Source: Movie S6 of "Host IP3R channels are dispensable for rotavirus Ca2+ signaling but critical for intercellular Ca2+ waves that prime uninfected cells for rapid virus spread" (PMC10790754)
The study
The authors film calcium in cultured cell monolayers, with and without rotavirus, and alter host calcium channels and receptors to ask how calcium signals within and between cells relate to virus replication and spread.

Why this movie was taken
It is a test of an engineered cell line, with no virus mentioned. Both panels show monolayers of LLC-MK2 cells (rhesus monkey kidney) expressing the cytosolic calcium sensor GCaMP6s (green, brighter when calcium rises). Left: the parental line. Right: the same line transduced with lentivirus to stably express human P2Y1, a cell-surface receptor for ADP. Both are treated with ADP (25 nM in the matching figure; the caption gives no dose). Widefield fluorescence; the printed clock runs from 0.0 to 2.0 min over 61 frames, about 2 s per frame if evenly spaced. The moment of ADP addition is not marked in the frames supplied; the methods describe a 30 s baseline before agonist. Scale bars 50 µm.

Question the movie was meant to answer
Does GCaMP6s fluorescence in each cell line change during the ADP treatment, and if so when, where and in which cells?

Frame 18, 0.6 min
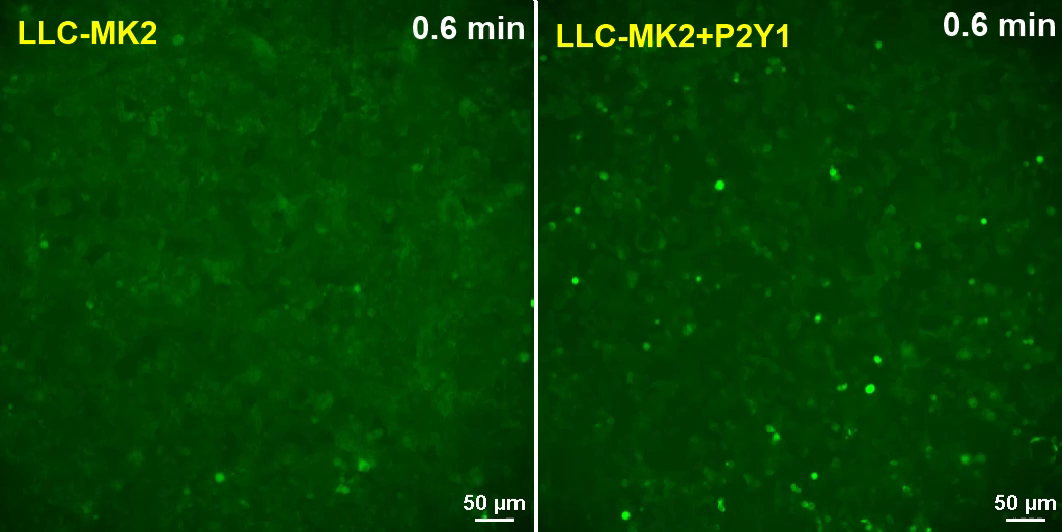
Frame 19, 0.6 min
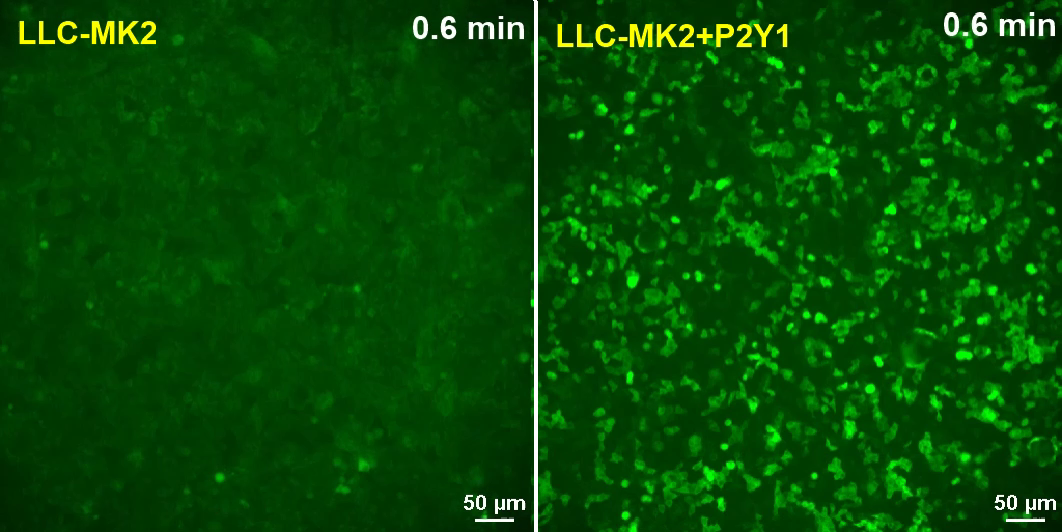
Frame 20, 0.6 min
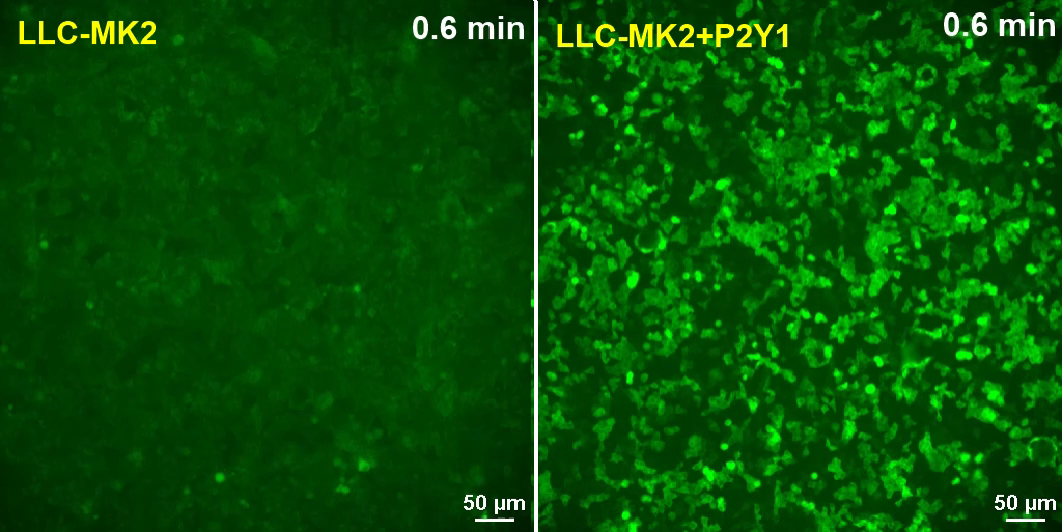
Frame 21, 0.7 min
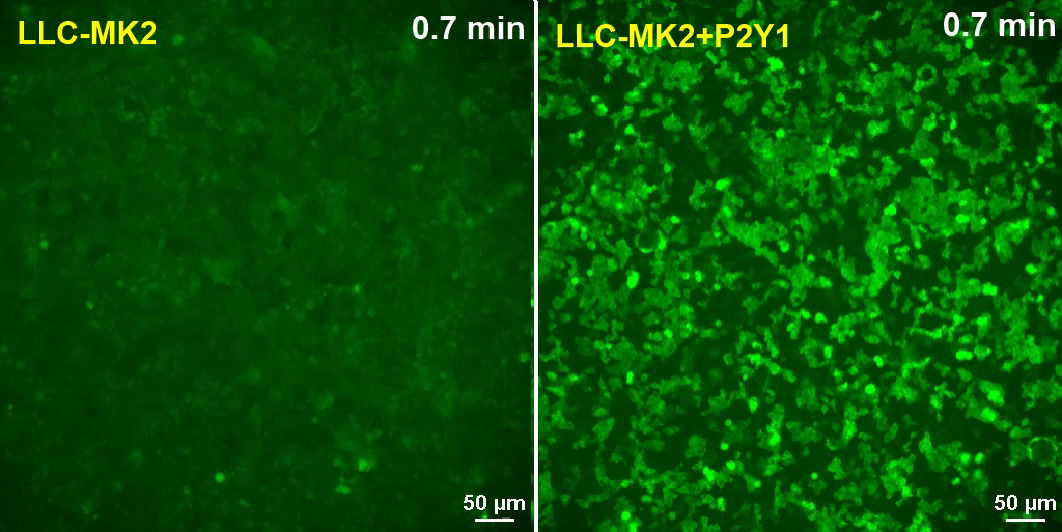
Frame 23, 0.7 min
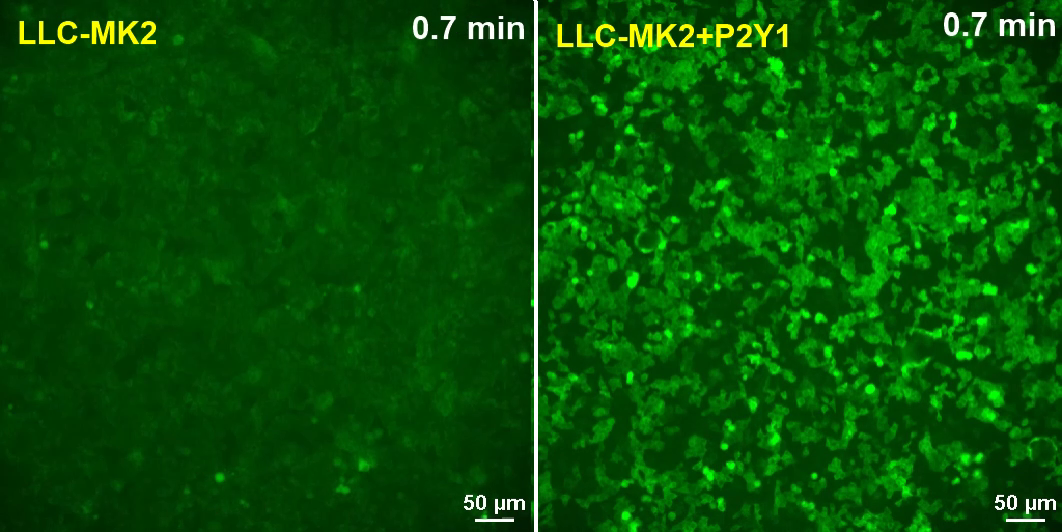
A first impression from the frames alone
Two repeat-signal modes coexist: brief spikes and long plateaus. Frames: the touching pair spikes near 0.6, 1.1 and 1.6 min and falls between spikes. The wide doublet about 100 µm away relights near 1.1 min and stays bright to the end, and the upper-left compact cell relights near 1.0 min and stays bright for about a minute, longer than its first response. Knowledge: in many cells, baseline spiking reflects weaker drive and cycles of ER release and refilling, while sustained elevation often needs calcium entry or strong continuing drive. Inference: one clone-like line at one ADP dose may straddle the boundary between these modes, so the population trace would hide them. Sensor saturation could flatten fast spikes into a plateau, and injury could cause lasting elevation.

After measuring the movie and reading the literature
After ADP, second calcium signals vary in length
After one dose of ADP, kidney cells given an ADP receptor almost all flash once; about a third then light up again, some for a few seconds and some until the film ends, with many in between.

The tests that would show why cells differ (calcium removal, entry block, low-affinity sensor, doses, longer filming) cannot be run on this film, so what follows is about behaviour, not mechanism.

The picked cells do what was described. In the P2Y1 panel a touching pair flashes together three times, about 30 s apart, and falls nearly to its starting level between flashes. A doublet 102 µm away and compact cells to the upper left flash, dim, then relight near 1.0-1.2 min and stay well above baseline to the end. The parental panel shows nothing comparable: 0 of 2,091 sites against 219. Drift is absent and overall clipping small.

Of 603 responding spots, 122 had a second rise with enough follow-up. The share kept 14-24 s later was low in 18, high in 64 and intermediate in 40. Whether this is one spread or two groups is undecided: all cells together do not reject one hump (p = 0.09), while the strongest 80 relights do (p = 0.013, a cut-off chosen afterwards), with 26 of those 80 still in the middle. Among plateau-like cells 17 of 64 rebound above a noise floor that 2 of 600 parental sites passed, as partly fused oscillations would; 47 do not. 'Plateau' means lasting up to a minute at most, because the film stops.

Saturation is a poor general explanation: 3 of 64 plateau-like cells approach the ceiling, though the named examples are among them or close, and first flashes decayed equally fast in both groups.

Earlier responders kept the second rise longer (rho -0.35), a hint of stronger drive. But medians differ by 0.02 frame in compressed video, first amplitude predicts nothing, and the spiking pair fired early. The line is not described as clonal; it was transduced at MOI 10 and drug-selected, so unequal receptor levels are possible but unmeasured. Calcium entry is untested, and the sister MA104 line was stimulated in calcium-free buffer.

The paper uses the movie to show that the receptor works. Its Fig 7D average has a second hump near 1.4 min, so averaging shows the repeat but hides its variety. The nearest paper opened, PMC3903530, already describes distinct Gq calcium patterns in one field of clonal HeLa cells at one dose, and PMC4580325 shows receptor overexpression turning spiking into sustained rises. What is left is a real but ordinary example in another cell line, seen in one film; neither other movie opened could test it.

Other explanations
1. Two discrete modes (about 28%). For: two-component BIC in all sets, p = 0.027 (96 cells) and 0.013 (80 cells), and neighbours agree in label more than chance (0.77 against 0.65, p = 0.02). Against: p = 0.09 for all cells; about a third intermediate. Amplitude cut-offs were chosen after seeing the first result and not corrected.
2. Clipping or sensor saturation making plateaus (about 5%). For: the named doublet and compact cells are among the brightest, with up to 24% of pixels clipped at the start of the relight. Against: only 3 of 64 plateau-like cells exceed grey 225 after relighting, median late maximum 126; the named cells' later levels are mostly unclipped; first flashes decayed equally fast (median 7 frames in both groups). Spikes faster than the 2 s frame would count as fused oscillation.
3. Injury (about 4%). Against: plateaus sag and sometimes rebound, and retention is unrelated to baseline brightness (rho 0.03). No death marker.
4. Compression, focus or illumination artefact (about 3%). Against: opposite behaviours at the same frames nearby, no drift, flat parental panel.
5. Calcium entry is a mechanism for either reading, untestable here.

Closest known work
Nearest: PMC3903530 (opened for passages). In one field, clonal HeLa cells at one histamine dose show sustained or damped oscillations, a two-peaked histogram, traced to cell-specific IP3 production (PLC-beta1/4). Same: a Gq receptor, one dose, one field, distinct patterns. Different: 'sustained' there means undamped spiking.
PMC4580325 (opened for passages): clonal HeLa and HEK293 cells give oscillatory or transient-then-sustained responses depending on density, and H1-receptor overexpression turns oscillations into sustained rises at high dose. Same: both shapes, overexpressed Gq receptor. Different: separated mainly by density or dose.
PMC5199124 (opened for passages): ATP responses of one population cluster into three cell states, mostly from IP3R response variation.
PMC10790754 (source, opened): population hump only.
Left as new: only the example, P2Y1-transduced LLC-MK2 cells at 25 nM ADP. Eight searches found no single-cell report of it.

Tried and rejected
Saturation as the general cause. First amplitude, first width, interval to relight and baseline brightness as predictors of retention: all near zero. Deeper troughs go weakly with longer retention (rho -0.20, p = 0.03). Spatial clustering of labels: 0.77 against 0.65, p = 0.02, one test, not pursued. My first conclusion, that a single hump was adequate, did not survive amplitude cut-offs. My first rebound count (24 of 64 by >=15%) included near-noise events; with a noise floor it is 17 of 64. Movies S3 and S7 as repeats: clipped, too slow.

